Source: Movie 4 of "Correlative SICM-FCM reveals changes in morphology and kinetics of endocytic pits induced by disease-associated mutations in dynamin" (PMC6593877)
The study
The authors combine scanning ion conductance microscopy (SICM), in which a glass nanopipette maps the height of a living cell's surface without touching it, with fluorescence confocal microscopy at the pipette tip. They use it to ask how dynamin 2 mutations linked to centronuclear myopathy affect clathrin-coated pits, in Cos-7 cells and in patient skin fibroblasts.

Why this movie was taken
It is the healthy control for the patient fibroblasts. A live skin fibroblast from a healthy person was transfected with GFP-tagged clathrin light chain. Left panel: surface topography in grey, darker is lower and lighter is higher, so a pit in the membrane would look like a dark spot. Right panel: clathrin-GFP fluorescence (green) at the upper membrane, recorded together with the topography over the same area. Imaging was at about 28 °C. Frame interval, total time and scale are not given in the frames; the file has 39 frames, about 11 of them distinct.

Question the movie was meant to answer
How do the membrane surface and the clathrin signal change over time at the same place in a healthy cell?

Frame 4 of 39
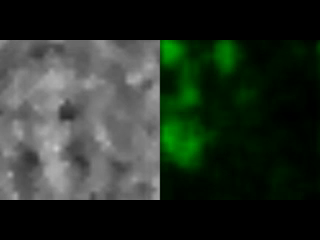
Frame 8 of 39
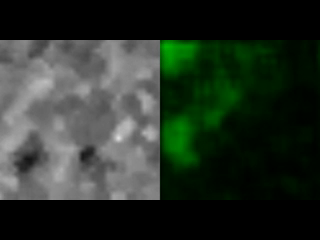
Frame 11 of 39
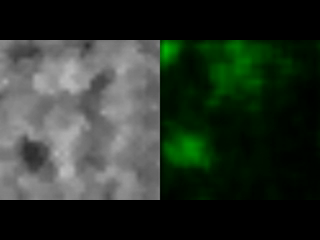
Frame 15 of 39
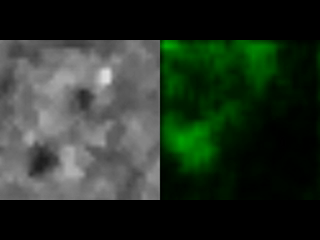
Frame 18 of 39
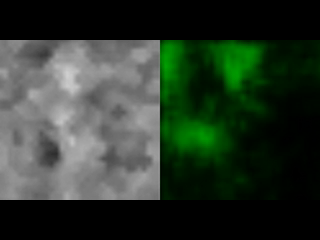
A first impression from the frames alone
Hollow and clathrin patch travel together at a nearly constant offset. Seen: from frame 4 to 36 the hollow usually sits below and slightly to one side of the brightest clathrin, by roughly a tenth of the field. Both move away from the near side edge until about frame 18-22, then back and upward by frame 33-36. The gap is smallest at 11 and largest at 29. Inference: two unrelated structures would not be expected to keep this spacing. Either the height and fluorescence maps are misregistered, so this is a better coated-pit candidate than raw overlap suggests, or the opening sits at the flank of a larger flat clathrin plaque. These readings give opposite answers about whether the hollow is coated.

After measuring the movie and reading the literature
Clathrin spot and pit drift together, probably misaligned
In one healthy cell a membrane hollow and a nearby clathrin spot stay about 0.2 micrometres apart in 9 of 11 scans, but drift of the whole field accounts for their shared movement, and imperfect alignment of the two maps is the likely, though untested, reason for the gap.

Clathrin should lie directly beneath a coated pit. In this healthy fibroblast the hollow sits below and to the right of the nearest clathrin patch, and the first reader saw the two move together. The deciding control, beads visible in both channels, does not exist here, and the best substitute, asking whether one shift aligns all hollows, failed in this movie: 2 of 9 with and 2 of 9 without the shift. The cause of the gap is therefore inferred.

The gap itself is seen. In 9 of 11 distinct scans, for one pair, the patch lies 12.7 px left of and 17.8 px above the hollow, about 0.2 µm. It varies from 9 to 32 px and is lost at frame 36.

The inference from shared movement does not hold. The rest of the membrane, with the hollow masked, drifts along the same path. Hollow and patch follow it (r=0.81-0.91), and nothing measurable remains between them when it is removed (r=0.22 and 0.07, n=9). A second hollow with almost no clathrin keeps an equally steady distance from the same patch (SD 8.0 against 7.5 px, 6 frames). Here, steady spacing is not evidence of association.

Why a gap? Two of five other movies show fixed offsets in other directions. In sv6, one shift learned on half the scans puts 106 of 125 pits in the other half on bright clathrin, against 24 of 125 unshifted, and every pit of a frame in 32 of 46 multi-pit scans, against none. Clathrin there rises with the pits (rho=0.74). sv5 gives 58 of 62 against 42 of 62. That favours misaligned maps in those two recordings; carrying it over to this one is inference, about 60%. Against it, green areas in sv5 and sv6 are broad, pit and clathrin steps agree on one axis only, and sv1, sv2 and sv3 give no clear offset.

A pit at a plaque's flank has precedent, and flat clathrin is common in these cells by TEM, but nothing here resolves a plaque. A calibrated AFM-confocal study found 27-38 nm between centres.

Fig. 3A shows the displacement in the authors' own arrows, and Fig. 3E shows one in the sv6 direction, without comment. Their reading of a coated pit is not contradicted. The lesson is limited: in this movie, sv5 and sv6, raw overlap should not decide whether a hollow is coated, and drift should be removed before joint movement is read as association.

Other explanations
1. Opening at the flank of a larger flat clathrin plaque: about 15%. For: flat clathrin is a common class in control fibroblasts by TEM (Fig. 4D) and pits seemingly emerging at plaque periphery are known. Against: nothing here resolves a plaque; sv5 and sv6 show offsets in other directions. Untested in this movie.
2. Two unrelated neighbours carried by one drift: about 20%. For: drift alone reproduces the constant spacing, 1 of 1 uncoated control hollow does the same. Against: the paper reports clathrin accompanying pits (n=43 pits), though that rests on the same instrument. Caveolae outnumber coated pits greatly here (Fig. 4E), a possible identity for the uncoated hollow (inference).
3. Patch centre pulled upward by blur and merging with the upper clathrin band: likely contributor; gap ranges 9-32 px as patch shape changes.
4. Time lag between channels: <5%; recorded pixel by pixel, offset lies on both axes (inference).
5. Noise: unlikely at frames 8-18 and 25 (3.7-4.2 MAD), plausible at 22, 33, 36.

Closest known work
Nearest: PMC5953504 (opened, passages read). HS-AFM plus confocal of clathrin pits in Cos-7: pit-to-clathrin centre offset 27±20 nm (fixed, n=7) and 38±13 nm (live, n=8) after calibrating tip position; live increase partly put down to time lag between scanners; drift corrected. Same: the same quantity. Differs: calibrated, about 5 times smaller. Left as new: only that this recording carries a larger, uncalibrated offset.
PMC6593877 (source, opened): offset visible in Fig. 3A and 3E, not discussed.
PMC5511353 (opened): pits and vesicles on plaques or at their periphery; HeLa super-resolution, no live height map.
PMC9576739 (opened): adjoining flat and domed lattice in EM.
PMC2731173 (abstract only): coated pits and plaques.

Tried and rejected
Wide-lag cross-correlation gave edge peaks ((44,44)); window narrowed, then shuffled pairs subtracted, after which this movie was not significant. A check returned nothing and a check stopped early; both redone. The spacing shuffle (p=0.0008) ignores drift: circular shifts show the spread growing smoothly, as drift would give. The cross-validated one-vector test failed in sv4 (2 of 9 both ways) and helped little in sv2 (78 against 72 of 119). My earlier statement that sv2 supports a fixed session offset is withdrawn. Second hollow not trackable at frames 11-18; its identity across that gap is assumed. Deepest-spot pairing in sv1-sv3 was too scattered.

